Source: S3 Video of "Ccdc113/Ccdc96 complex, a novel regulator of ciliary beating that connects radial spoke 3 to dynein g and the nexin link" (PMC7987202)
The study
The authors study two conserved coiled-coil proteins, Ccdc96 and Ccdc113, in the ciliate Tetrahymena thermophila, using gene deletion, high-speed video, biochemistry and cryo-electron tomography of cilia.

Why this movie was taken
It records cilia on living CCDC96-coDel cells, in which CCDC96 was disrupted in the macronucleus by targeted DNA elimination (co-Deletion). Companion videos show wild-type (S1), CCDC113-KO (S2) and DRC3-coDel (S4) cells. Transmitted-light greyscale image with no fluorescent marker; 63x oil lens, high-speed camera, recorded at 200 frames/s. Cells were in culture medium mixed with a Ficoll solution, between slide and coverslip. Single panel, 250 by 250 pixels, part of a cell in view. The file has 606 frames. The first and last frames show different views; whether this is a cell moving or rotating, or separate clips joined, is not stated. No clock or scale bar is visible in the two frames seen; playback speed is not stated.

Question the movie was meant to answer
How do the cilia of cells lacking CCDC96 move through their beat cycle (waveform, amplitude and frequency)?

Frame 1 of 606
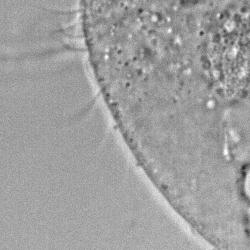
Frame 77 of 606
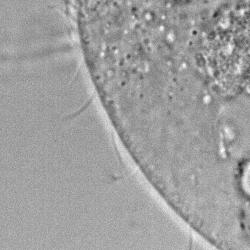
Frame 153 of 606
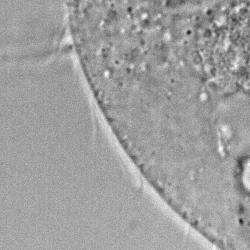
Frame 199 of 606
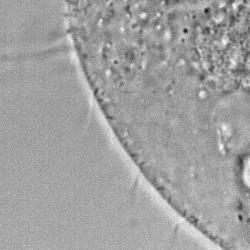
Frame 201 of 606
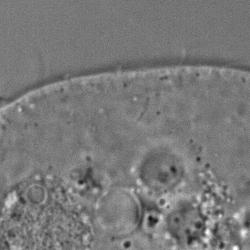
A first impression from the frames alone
Neighbours have unequal, changing periods, so phase lags slip. Seen: the order of raised and lowered shafts changes from round to round in the first cell (1-199), a faster cilium catches up with the crest cilium by 397 in the second, and the mid-flank overtakes the crest pair by 553 in the third. In the wild-type companion the flank shares nearly one rhythm. Inference: each cilium's oscillator is irregular, or hydrodynamic coupling is too weak in Ficoll to entrain it.

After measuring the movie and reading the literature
Cilia lacking CCDC96 fall out of step
In two of three filmed Tetrahymena cells lacking the protein Ccdc96, cilia along the same edge clearly beat at different rates and drift through each other's rhythm within a few beats, while most of the edge of the one normal cell filmed keeps a shared rhythm.

Cilia on a healthy Tetrahymena are expected to beat in a coordinated way. The question was whether cilia on cells lacking Ccdc96 keep separate time. Rescue, viscosity changes and more wild-type cells could not be tested, so the cause stays open.

The movie joins three cells, about 100 distinct frames each. I registered each, unrolled the cell edge and plotted motion against time. The stills given to the first reader sampled fewer than two views per beat in the second and third cells, so changing order there could be a strobe effect; the continuous plots avoid that.

Slip is traceable in two of three cells. In the third, a mid-flank cilium strokes every 13-14 frames while a crest cilium strokes every 15-22, about seven beats to five. Raw frames show the mid-flank moving from lagging to rising with the crest pair. In the second, periods run from 12.8 to about 22 frames and the faster cilium catches the crest one by frame 397. The first cell is too blurred to count.

The one wild-type cell is steadier. In equal 100-frame windows the median frequency difference between positions is 0.04-0.12, against 0.17 in the cleanest mutant clip; the larger values in other mutant clips are inflated by search limits. Wild type is not perfect: its lower edge drifts about one cycle in 26 beats, and single pairs can differ by up to 0.46. CCDC113 and DRC3 mutants also show wide spread, but no single-cilium slip was traced, and an earlier measure disagreed for one DRC3 clip.

Several results narrow the reading. The fast cilium is almost metronomic, so periods are not generally changing. Two crest cilia about 35 px apart stay together over the four strokes in which both are seen, yet a pair only about 45 px apart slips, so I no longer claim that distance decides. In the second cell the period rises smoothly along the edge, which suits a gradient along the cell as well as random differences. Row identity was not established, though a fixed offset between rows cannot produce unequal rates.

The paper plots mean frequency and amplitude and mentions cycle-to-cycle shape changes in one cilium. Later Tetrahymena papers describe lost metachrony in CFAP91-KO and less coordinated beating in RSP3B-KO; drift between unequal flagella is known in Volvox. What remains new is a measurement for CCDC96 in two cells: a new case of a known kind. The movie's time base also appears decimated (inference).

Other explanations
1. A frequency gradient along the cell, perhaps normal but exaggerated. About 20%. For: smooth rise in B; CFAP91-KO has slightly faster, more coordinated beating near the anterior end; wild-type lower edge drifts. Against: C is not monotonic (about 13.5, 19, 16.7).

2. Different rows or focal planes. About 12% as main cause. For: cilia followed are roughly 40-110 px apart (about 4-11 um at an inferred 0.1 um/px), and row identity was not established. Against: a fixed row offset cannot give unequal frequency; cilia are sharp and sweep in plane.

3. Irregular individual oscillators. About 8% as sole cause. For: B 200 and C 232 vary; the paper notes cycle-to-cycle waveform and amplitude change. Against: C 145.

4. Ficoll alone. Under 5%: one mix stated for recordings, and wild type largely holds its rhythm; viscosity was not varied.

5. Strobe or splice artefact. Under 5%: affects the stills, not the continuous kymographs made within cuts.

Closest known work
Nearest: PMC9776847 (opened), Tetrahymena CFAP91-KO (RS2/RS3 base): neighbouring cilia 'frequently exhibited different beating behavior' and 'tend to lose metachrony and collide'. Same organism and kind of defect; different gene, stronger.

PMC12399478 (opened): RSP3B-KO, less coordinated beating, waveform and amplitude inconsistent between neighbours and between cycles. Same kind; different gene.

PMC7987202 (source): mean frequency and cycle-to-cycle shape only.

PMC4113993 (opened): Volvox flagella of unequal frequency drift, slip or lock with spacing. Same physics; separate cells.

PMC3973360 (opened): Chlamydomonas slips and drifts with unequal cis/trans rates. Two flagella.

PMC6208767 (opened): passages read on FAP43-KO state no phase slip.

Left as new: measured unequal rates and slip for CCDC96 loss, in 2 cells.

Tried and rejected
Distance-limited locking: dropped after a check (locked pair about 35 px, slipping pair about 45 px). Whole-clip registration failed on companion clips with hidden cuts or a dust particle; redone sequentially, D1 still failed. Automatic event picking in A and wild type also catches recovery strokes and other traces, not used. Autocorrelation doubles periods at some positions (B arc 50-90 reads about 25; events and spectrum give 12.8). Spectral periods at the search limit are unreliable. Wild-type demodulation has one-cycle unwrap jumps at low amplitude, treated modulo one.

